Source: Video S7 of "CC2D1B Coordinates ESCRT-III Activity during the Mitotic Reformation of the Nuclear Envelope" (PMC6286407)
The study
The authors study how the ESCRT-III membrane-remodelling machinery is regulated in human cells while the nuclear envelope reforms at the end of mitosis, using siRNA depletion and live imaging.

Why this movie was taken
It is part of the initial characterization of a tagged ESCRT-III subunit. HCT116 cells stably express CHMP2A joined to GFP by a flexible linker (green, below normal levels) and H2B-mCherry (red, chromatin). Two clips play one after the other, labelled in the frames: siCtrl (control siRNA), then siCHMP7 (siRNA against CHMP7, an ESCRT-associated protein). Spinning disk confocal, 100x objective, one image every 15 s within each clip. No clock is visible in the frames supplied; scale is not given.

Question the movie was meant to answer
Where and when is the green signal found relative to chromatin in dividing cells, and is it the same or different with CHMP7 siRNA?

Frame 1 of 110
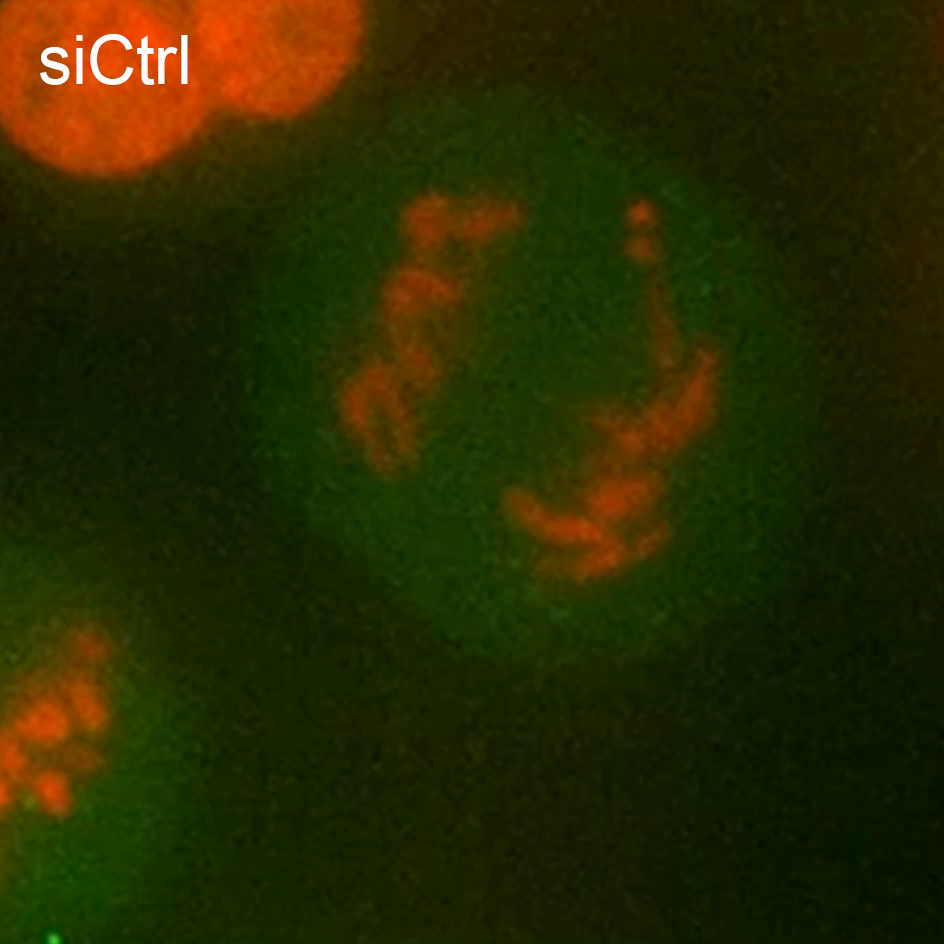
This human HCT116 cell is in anaphase: its sister chromatids have parted into two sets, still condensed enough that separate arms stand out in the H2B-mCherry signal, and the cell body is still round with no cleavage furrow. One arm with two small knobs trails from one of the sets, perhaps a long or lagging chromosome. Interphase nuclei next to it are smooth and rounded, while another neighbour also carries condensed chromosomes.

The cell must soon enclose each chromatin mass in a new nuclear envelope. From other work, ER-derived membrane spreads over the chromatin discs in late anaphase, leaving holes where spindle microtubules pass through. ESCRT-III subunits, including CHMP4B and CHMP2A, polymerise there briefly, helping to close the holes and, with spastin, to clear microtubules; VPS4 then disassembles the polymers. CHMP7 binds the inner nuclear membrane protein LEM2 and recruits later subunits through CHMP4B [PMC5069351], so depleting it tests whether the tagged subunit depends on that route. The tag is called ESCRT-III-GFP here: the numbering of the paper's videos fits CHMP4B (Video S6) better than CHMP2A (Video S7), but nothing in the frames names it.

For now ESCRT-III-GFP is spread through the cytoplasm, with no rim or foci on either chromatid set. This fits a soluble, unassembled pool, as expected before the membrane has enclosed the chromatin, and provides the baseline for any later recruitment in this control cell.

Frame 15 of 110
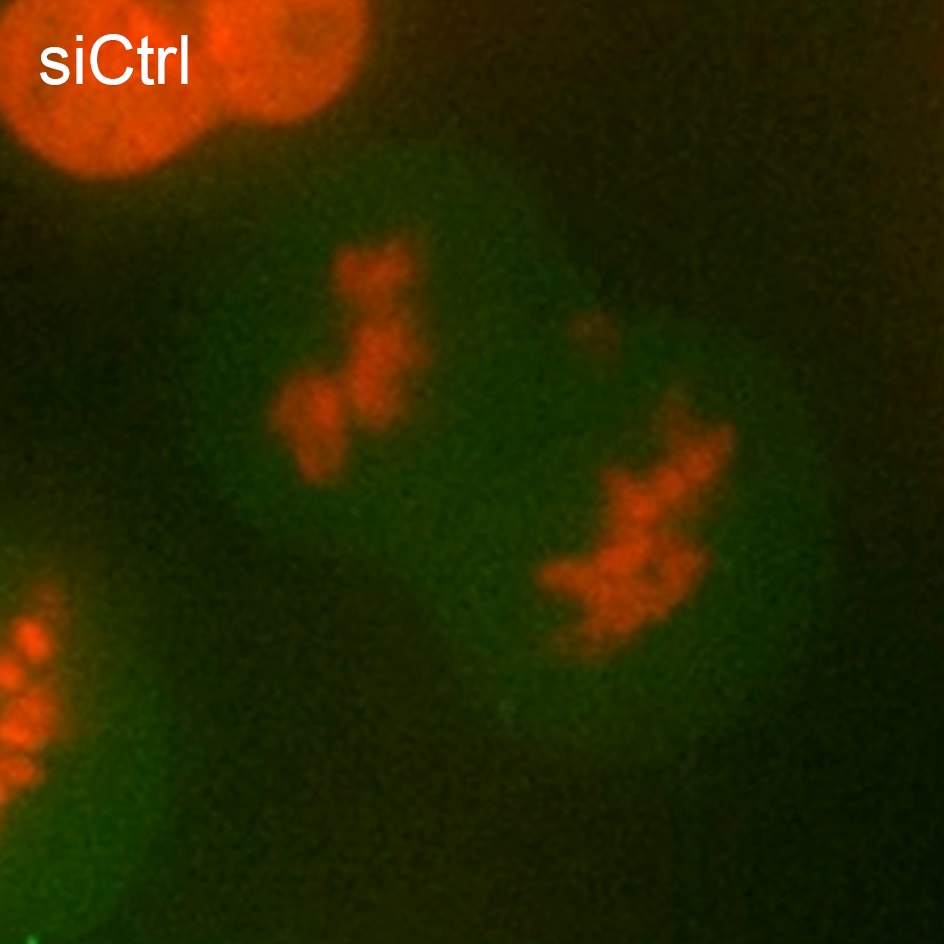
The control cell has moved from anaphase into cytokinesis over about 3.5 minutes: it lengthened along the spindle axis as its chromatid sets moved about a third farther apart, and a furrow now indents both flanks between them. From other work, the central spindle activates RhoA at the equator, driving the actomyosin ring that probably pulls this furrow in. Within each set, the separate arms have drawn together into a denser, blunter H2B-mCherry mass, which favours wrapping all the chromosomes in one nucleus.

The knobs noted earlier no longer look like the tip of one arm. The arm shortened toward its set, while the knobs stayed behind near the furrow and faded, probably drifting out of focus. They may be a lagging chromosome or fragment that could form a micronucleus, though a link outside the focal plane is possible.

ESCRT-III-GFP remains diffuse, with no rim or foci on chromatin, so furrowing has begun before any detectable ESCRT-III assembly there.

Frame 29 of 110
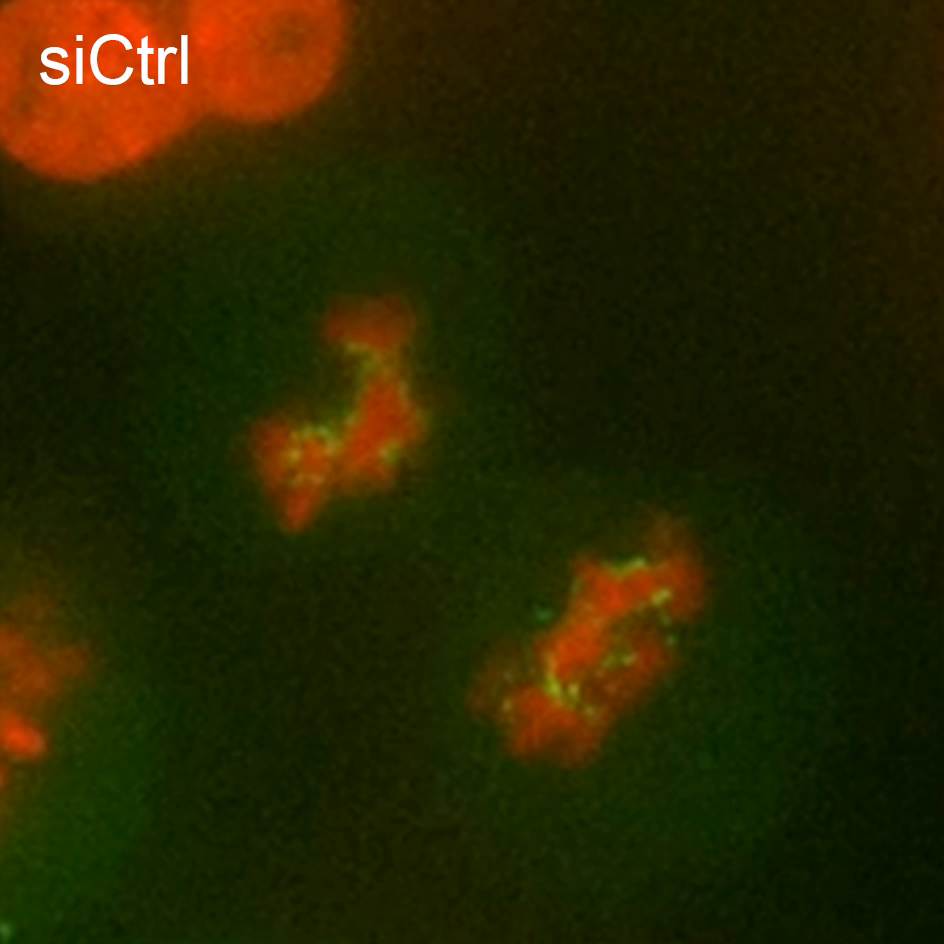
The control cell now assembles ESCRT-III on both daughter chromatin masses, at the stage when the nuclear envelope is expected to be sealing around them. ESCRT-III-GFP first gathered into a few foci within a minute of the last note, mainly at the pole-facing edge of one set and at a tip of the other. Over the next two and a half minutes they multiplied from two or three to a few dozen, lining the pole-facing hollow of one set and reaching the furrow-facing sides and interior clefts of both.

This patchy pattern fits polymerisation at many separate membrane holes, probably where spindle microtubules still cross, though neither membrane nor microtubules are labelled. In other work ESCRT-III gathers in a chromatin 'core' close to spindle microtubules, with one part facing the pole and one facing the midzone [PMC12607486], which would suit foci on both faces. The two sets began within about 15 seconds of each other, which suggests a shared cell-cycle cue, such as falling CDK1 activity, which otherwise holds CHMP7 off LEM2 [PMC8324300], or simply simultaneous membrane arrival.

The furrow has narrowed further and chromatin is more compact. The knobs have left the focal plane, so their fate remains unknown.

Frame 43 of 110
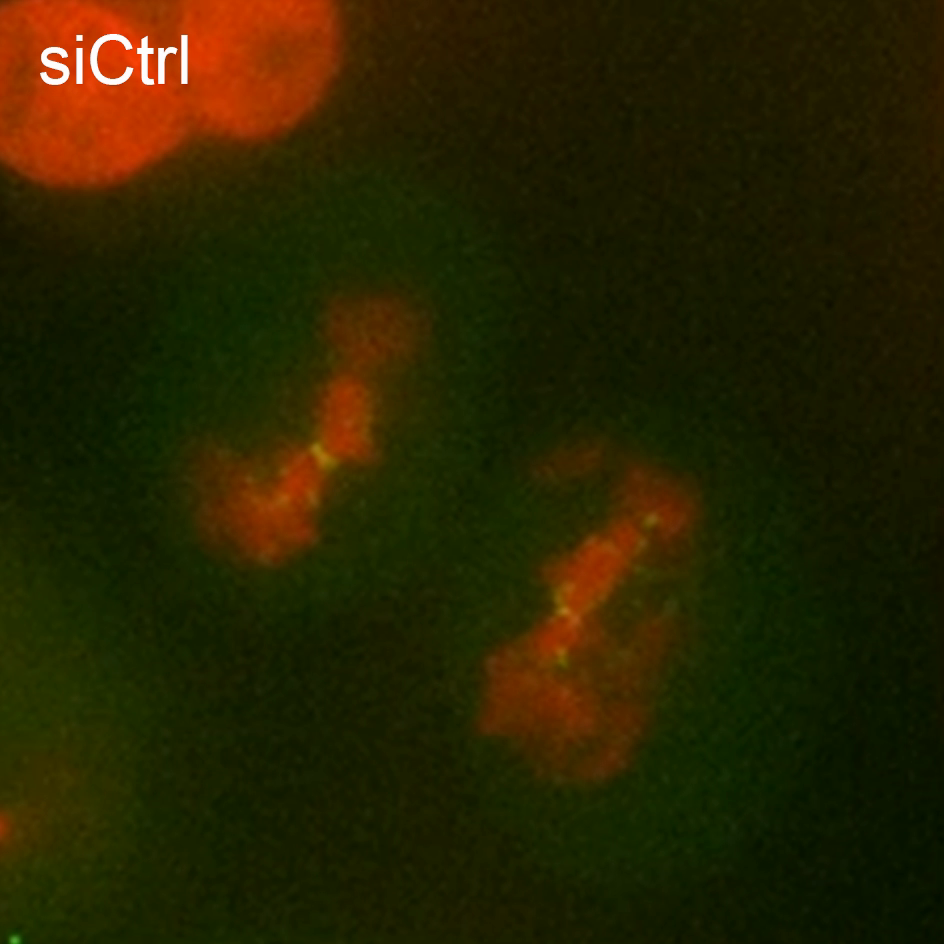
ESCRT-III is now leaving the reforming nuclei in this control cell, about six minutes after its first foci. Over the first minute and a half of this interval assembly was still growing: ESCRT-III-GFP went from scattered specks to fewer, brighter clusters and short lines along the central part of each chromatin mass, its peak for this cell. These then thinned steadily to well under half their peak strength, leaving about a dozen distinct foci, the strongest at narrow waists between chromatin lobes. The cytoplasmic pool barely dimmed meanwhile, so bleaching alone cannot explain the loss. VPS4 is probably disassembling the polymers as holes close. The last sites may be those where microtubules or deep clefts delay sealing, although sealing itself is not reported here; the central position also fits the chromatin core, where ESCRT-III is recruited in other work [PMC12607486].

Both daughters lose assemblies almost together, as they gained them. Their chromatin is meanwhile becoming smoother, broader and dimmer at the outer lobes, consistent with decondensation, while interphase neighbours stay bright.

A faint chromatin patch has appeared on the furrow-facing side of one daughter. It could be the earlier lagging piece or an out-of-focus lobe, and it carries no clear ESCRT-III focus.

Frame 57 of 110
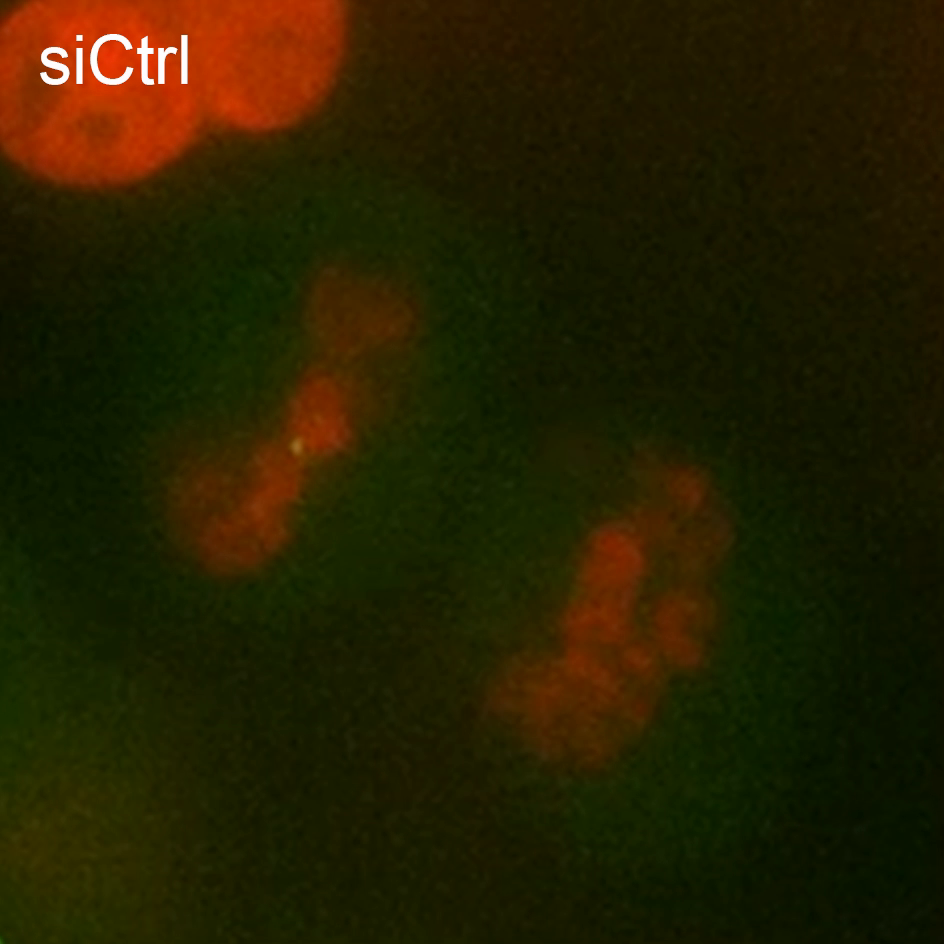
The control cell has almost finished taking ESCRT-III off its new nuclei, about nine and a half minutes after the first foci. The daughter with the open, lobed nucleus lost its ESCRT-III-GFP focus near one tip first. The cluster at its narrow waist then shrank to a weak streak and was gone by the end, as the chromatin there thickened. Its sister still keeps one compact focus at a waist that remains narrow, so it finishes at least slightly later. This supports the idea that deep clefts are the last places to be resolved, perhaps because microtubules or membrane linger there, but movement out of focus could also remove a spot.

ESCRT-III returns to a diffuse cytoplasmic pool, as expected if VPS4 recycles subunits. Chromatin keeps decondensing into smoother, rounder lobes. In the lobed nucleus they now curve around a pole-facing gap, through growth or slight rotation. The furrow-facing patch has faded from the focal plane, so its fate stays open.

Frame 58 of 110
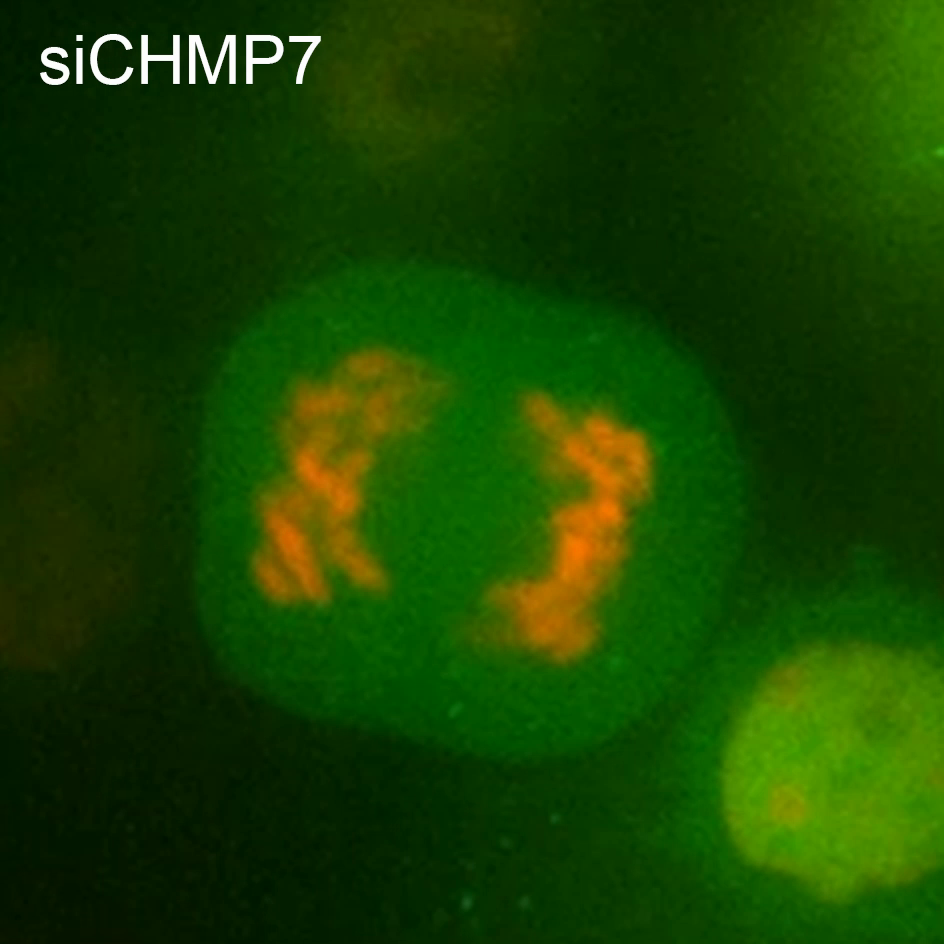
A different cell now begins the test: it was treated with CHMP7 siRNA and is in anaphase, so this is a new clip and not a later state of the control. Its sister chromatids have separated into two curved, still condensed sets with arms trailing toward the midzone, and no clear furrow has formed. The sets lie about as far apart as in the control's first image. Chromosome segregation has therefore reached this stage despite the siRNA, although how much CHMP7 remains is not shown.

ESCRT-III-GFP fills the cytoplasm without a rim or foci on chromatin. The few small specks away from the chromosomes could be endosomal ESCRT-III or aggregates. The control looked equally unassembled at this stage, so this is a matched baseline and not yet a CHMP7 effect. Control foci came about four and a half minutes after a similar stage, making that the window to watch.

The cytoplasm here is more than twice as bright in GFP as the control's was at the same stage, so, unless the clips were displayed differently, this cell simply has more tagged subunit and should not lack foci for want of it. An interphase neighbour has strong GFP signal throughout its nucleus, perhaps from cell-to-cell variation.

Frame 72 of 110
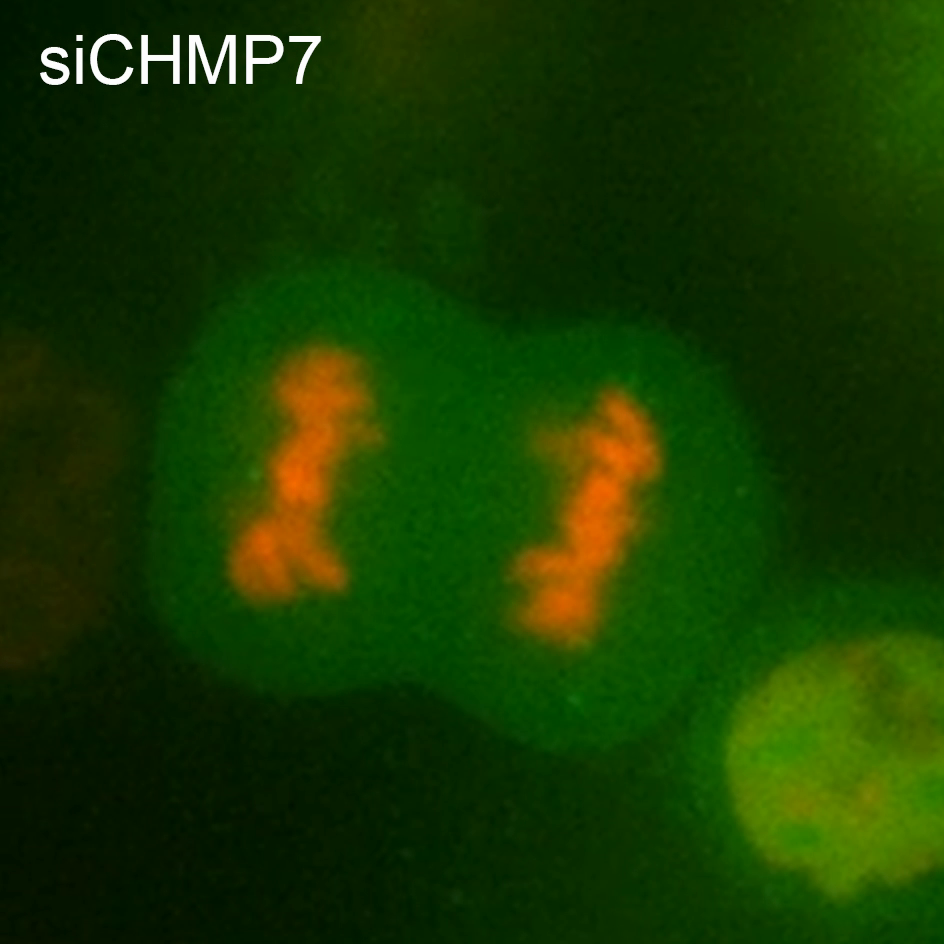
The CHMP7-siRNA cell has passed from anaphase into cytokinesis in about 3.5 minutes, with furrowing on much the same schedule as the control. Its chromatid sets moved only about 15% farther apart, mostly early on, against about a third in the control, while their loose arms drew in to form denser, bar-like H2B-mCherry masses. The shorter separation could be cell-to-cell variation, tilt or weaker spindle elongation; one cell cannot tell. A furrow appeared after about a minute and a half and deepened on both flanks, its plane roughly parallel to the chromatin masses. The actomyosin ring therefore seems to be working, so a general failure to leave mitosis would be a poor explanation if ESCRT-III fails to assemble later.

ESCRT-III-GFP is still diffuse, without a rim or persistent foci on chromatin. The few specks, including one beside the pole-facing side of one set, come and go, and similar specks lie well away from chromosomes, so they do not look like envelope assemblies. This is not yet a CHMP7 effect: the control also lacked foci at this stage and gained its first within another minute. The informative window is about to open.

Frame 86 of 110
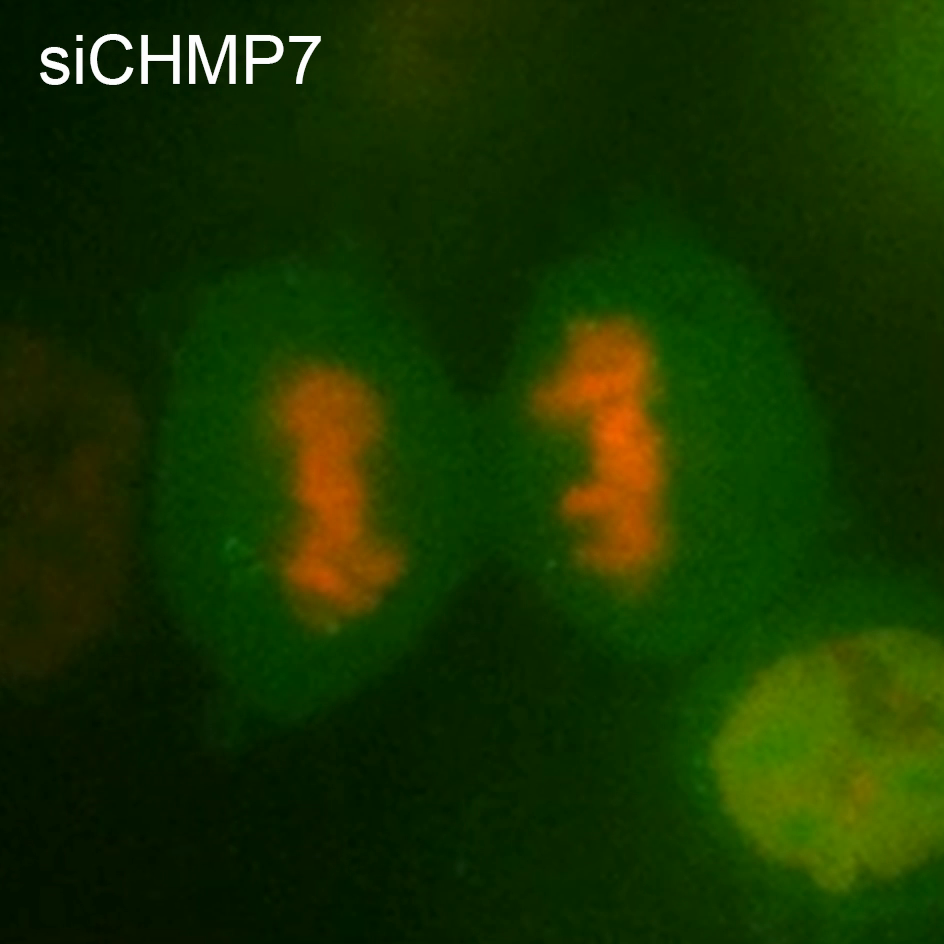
The CHMP7-siRNA cell has entered the period when the control built ESCRT-III on its chromatin, yet it shows no comparable assembly. ESCRT-III-GFP stays diffuse around both H2B-mCherry masses, including their pole-facing edges, waists and clefts. At the matching time, about seven minutes into its clip, the control carried a few dozen foci over the two sets. Here only sparse specks appear, mostly in the cytoplasm, including a small cluster on the polar side of one daughter. A faint speck at a chromatin tip, seen in the last two images, is too weak and isolated to count as a wave of recruitment.

Cytokinesis meanwhile continued: the furrow deepened steadily from both flanks to a narrow neck, and one chromatin mass became smoother and slightly dimmer. Mitotic exit is therefore progressing, and a cytoplasmic ESCRT-III pool remains available. This supports CHMP7 being needed to bring the tagged subunit to the reforming envelope, as reported for both CHMP4B and CHMP2A in HeLa cells [PMC5069351], probably with LEM2. A delay is still possible, and envelope membrane is not labelled, so its arrival and sealing cannot be judged.

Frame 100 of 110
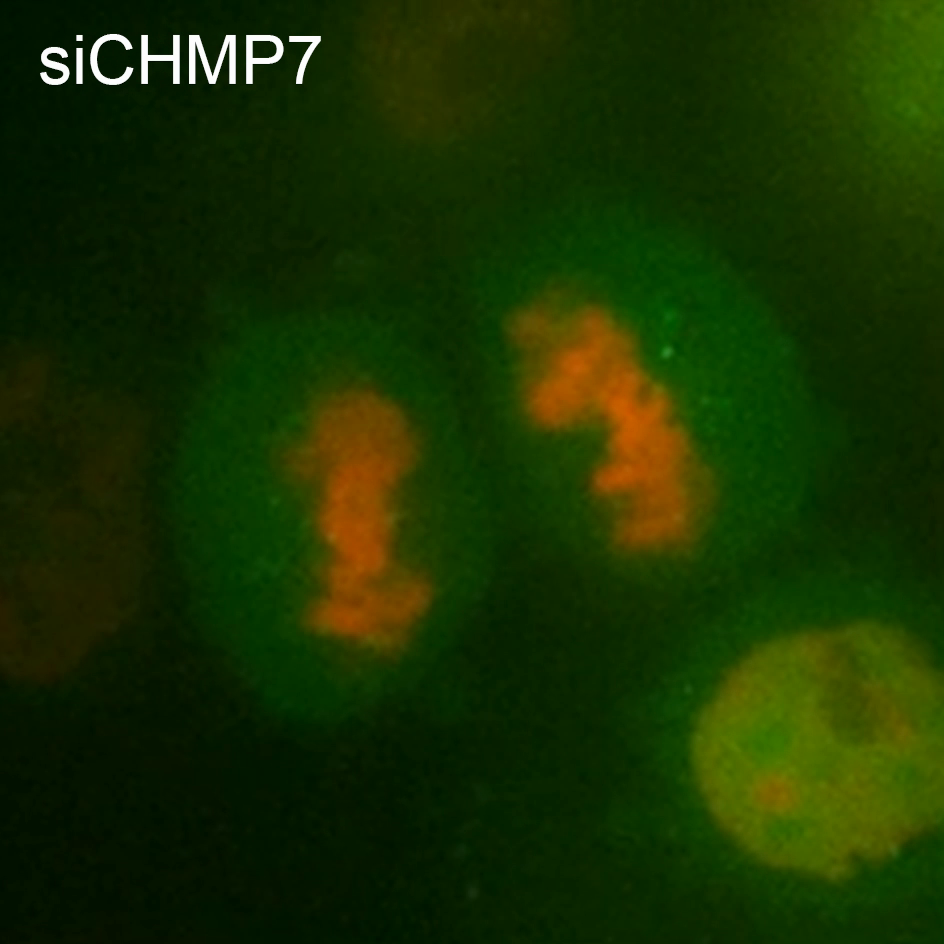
The CHMP7-siRNA cell has now passed through the time in which the control reached and passed its ESCRT-III peak, without a comparable wave of assembly. ESCRT-III-GFP stayed cytoplasmic and formed no lines or lasting clusters in the chromatin waists and clefts. The exception is one compact focus at a chromatin tip, which brightened to about the level of the control's first foci and vanished again within about a minute. With faint grains flanking one daughter's waist, it could be weak, late recruitment through residual CHMP7, or a passing vesicle and noise. A brighter speck cluster in the other daughter's polar cytoplasm lies off the chromatin and is probably endosomal or aggregated. A short delay of the normal wave is now less likely, and the case that CHMP7 brings the subunit to the envelope is stronger.

Cytokinesis went on regardless. The neck disappeared from the focal plane within about a minute, and the daughters then drew together, one tilting its chromatin; abscission itself cannot be judged. The outer chromatin lobes grew broader and dimmer, suggesting decondensation has begun. But the chromatin outlines have spread by only about a sixth since early cytokinesis, against nearly half in the control over the same time, so this step may be slower here. Whether the envelopes are sealed is not reported.

